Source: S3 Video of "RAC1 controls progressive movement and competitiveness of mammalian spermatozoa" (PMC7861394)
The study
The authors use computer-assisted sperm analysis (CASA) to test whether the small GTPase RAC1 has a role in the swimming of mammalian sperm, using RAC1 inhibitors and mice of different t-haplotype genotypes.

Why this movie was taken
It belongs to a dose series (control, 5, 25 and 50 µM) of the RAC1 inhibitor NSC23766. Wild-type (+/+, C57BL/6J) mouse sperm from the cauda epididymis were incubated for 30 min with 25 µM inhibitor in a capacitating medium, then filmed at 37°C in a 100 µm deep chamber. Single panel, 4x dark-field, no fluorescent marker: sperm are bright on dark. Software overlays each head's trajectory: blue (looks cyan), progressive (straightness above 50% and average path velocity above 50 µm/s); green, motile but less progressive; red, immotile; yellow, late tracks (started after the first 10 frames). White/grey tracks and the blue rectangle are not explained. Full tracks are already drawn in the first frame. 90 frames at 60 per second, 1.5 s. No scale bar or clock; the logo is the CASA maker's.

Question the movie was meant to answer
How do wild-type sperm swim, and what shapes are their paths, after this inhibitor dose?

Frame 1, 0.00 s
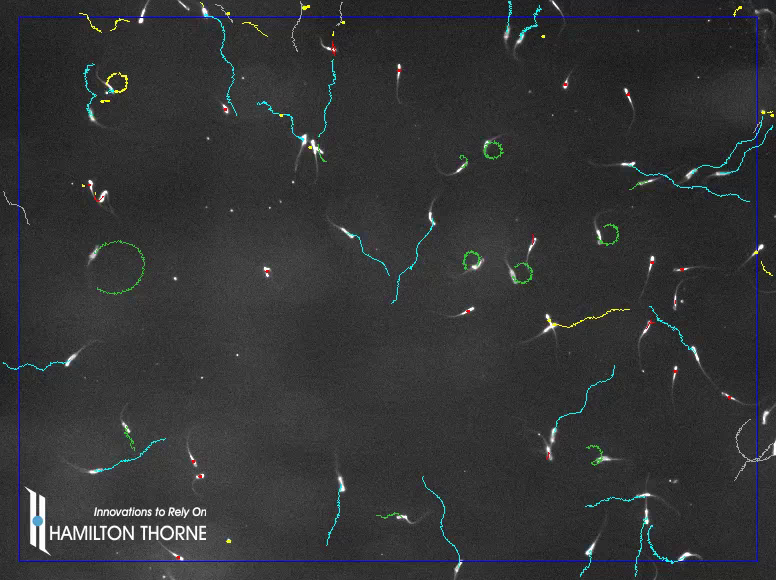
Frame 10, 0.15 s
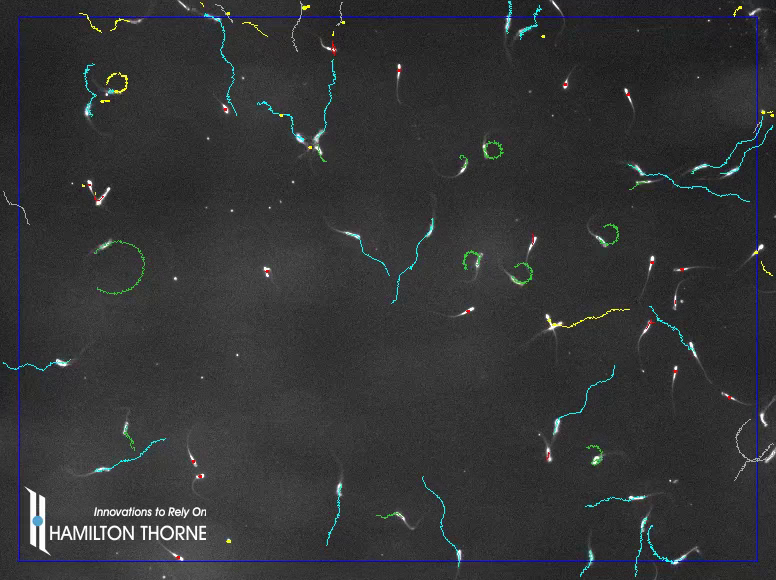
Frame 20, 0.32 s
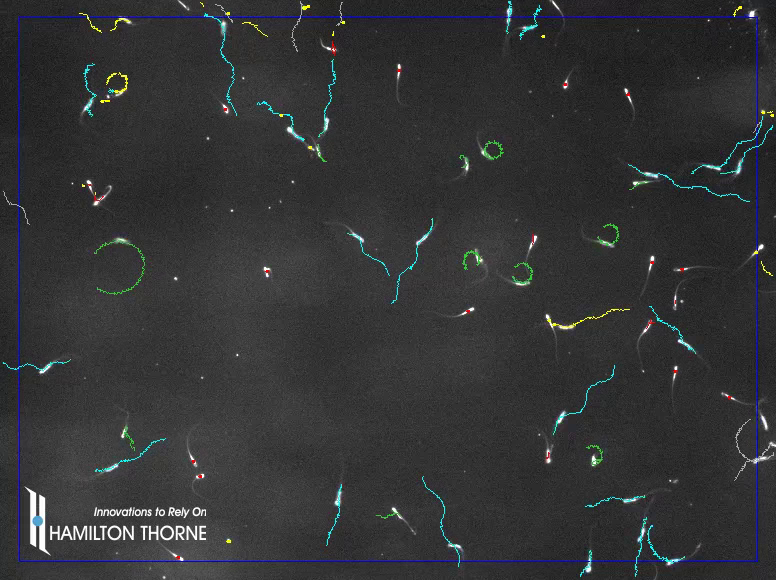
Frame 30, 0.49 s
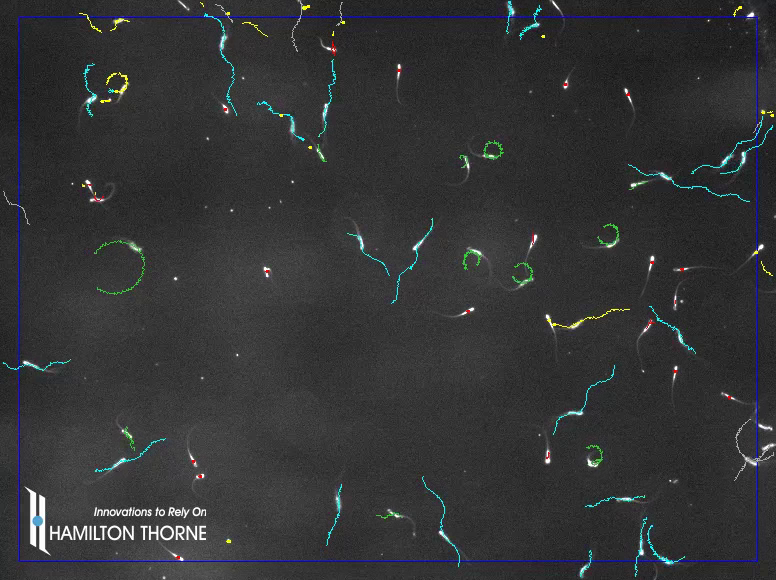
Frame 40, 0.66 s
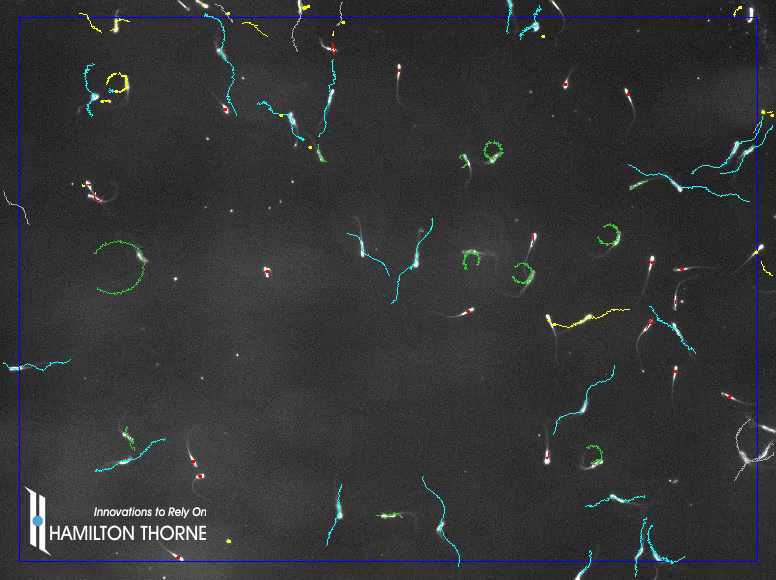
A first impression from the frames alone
A weaving sperm and the tight loopers turn at nearly the same angular rate; the weaver alternates sides and the loopers do not. Seen: the weaver's head is upright near 0.00-0.20 s, level near 0.42-0.51 s, upright near 0.76-0.89 s, level near 1.06-1.20 s and upright again by 1.37-1.50 s. That is about 80 degrees per roughly 0.3 s, or about 250 degrees per second by eye. The followed loopers turn about 290-370 degrees in 1.43 s, or about 200-260 degrees per second. Inference: both types may share one intrinsic turning rate, with the loopers having lost the regular side switch (a roll or bend-bias reversal). The inhibitor would then affect switching rather than create asymmetry. Head tilt is not identical to path direction, and only one weaver was measured.

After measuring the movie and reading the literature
Weaving and looping sperm share average turning rate
In two short clips of mouse sperm given a RAC1 inhibitor, the sperm that weaved from side to side and those that swam in circles turned at similar average rates of about 200 to 260 degrees per second, but the weavers' turning swelled and faded smoothly rather than flipping at a fixed rate, and whether the circling cells had stopped rolling could not be shown.

Two tests limit this finding. The turning of a weaver is not a constant that changes sign: 22 of 26 weavers follow a sinusoid better, with a test that recognised simulated sharp switching. And the sign of rolling published for mouse sperm, a flash of the head at each roll, was not found in 29 weavers here, though the optics differ.

What is seen is as follows. The weaver named by the first reader makes four alternating arcs of 63-71 degrees with almost no net turn. Path smoothing understates such turning, so I followed the axis of the head. It averages 264 degrees per second, against 202-268 for five tight loopers in the same clip.

Across cells, medians are 257 for 6 weavers and 202 for 7 loopers at 25 uM, and 249 for 8 weavers and 260 for 14 loopers at 50 uM. Neither difference is significant and cut-offs matter little. The pooled ratio is 1.06, with a 95% interval of 0.79-1.17; 12 of 14 weavers lie within the looper range. This is a match of averages only. Weavers' peak rates are 2.0 and 1.5 times the loopers' in the two clips, and 4 of 17 and 2 of 24 cells fit neither class.

Loopers circle both ways in similar numbers. They make up 0 of 6, 1 of 17, 7 of 17 and 14 of 24 clean cells with rising dose; the step from 25 to 50 uM is not significant. Weavers show no detected change in mean rate or in weave frequency (1.60, 1.52, 1.42 Hz), so slower switching is not supported. Loopers turn faster at 50 than 25 uM, so the beat may also become more lopsided.

The simplest account is known from untreated mouse sperm (PMC4354980): a lopsided beat gives a straight average path if the cell rolls and a circle if it does not. I put it at about 65%. Slow reversal of the bend without rolling remains possible. Whether the drug creates asymmetry cannot be settled, since fast rolling in control sperm would hide it at 60 frames per second. There is one clip per dose, and RAC1 as the cause is untested.

The paper reports circular tracks and falling linearity, but I found no turning rate, alternation or handedness in what I read. New here is only the rate comparison under this inhibitor. Faster filming of head orientation at each dose would decide it.

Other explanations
1. The drug creates or enlarges asymmetry (about 50% that it contributes; not exclusive). For: little resolved turning in control (median total 21 deg/s, 6 cells) and fresh sperm (median 30, 12 cells); loopers faster at 50 uM. Against: fast rolling would hide a bias; simulated 250 deg/s switching every 0.1 s reads 4.
2. The bend bias reverses slowly without rolling, about 20%. For: smooth sinusoid, no brightness lock. Head width peaks twice per weave in phase (R 0.59, 29 cells), which bending, rolling or the overlay could all give.
3. Coincidence of two different motility types, about 15%. For: at 50 uM weavers are faster (56 v 43 px/s, p=0.003) and turn less per distance (p=0.003), and the peak rates differ. Against: at 25 uM neither speed (p=0.10) nor turn per distance (p=0.73) differs detectably.
4. Loopers held at a chamber wall, about 25% as contributor; depth is not recorded.
5. Tracking or overlay artefact, under 5%: seen by eye, head axis and path agree for most loopers, no repeated frames, no duplicate tracks.

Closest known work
PMC4354980 (Babcock 2014; opened by keyword). Same: mouse sperm with alternating lateral excursions that roll regularly; non-rolling sperm circle, direction set by which head face is up (>50 cells, no exception); infrequent rolling flips the circle; beat asymmetry is proposed to set circle radius. Differs: no RAC1 inhibitor; no weaver-versus-looper turning-rate comparison in the passages read. Left as new: that comparison after NSC23766, and the sinusoidal heading of these slow weavers (about 1.5 Hz; its example cycled at 3.1 Hz).
PMC11809349 (opened by keyword): simulations in which rotation makes asymmetric beats progressive; no drug.
Abstracts only: PMC8387022 (bovine rolling), PMC6023239 (mouse roll chirality), PMC8249298 (planar asymmetric beat gives circles).
A search for RAC1/NSC23766 with rolling found the source paper as the only one on the drug.

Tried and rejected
First blob tracker broke on the overlay. Heavy path smoothing understates weavers. Light path smoothing let beat noise make false reversals in slow cells, even tight loopers. Head axis adopted. Brightness as roll marker: negative. Weave-to-loop change within a cell: none secure. Constant-rate sign flip: rejected in 22 of 26. Switching slowing with dose: not detected. Duplicate tracks: none.

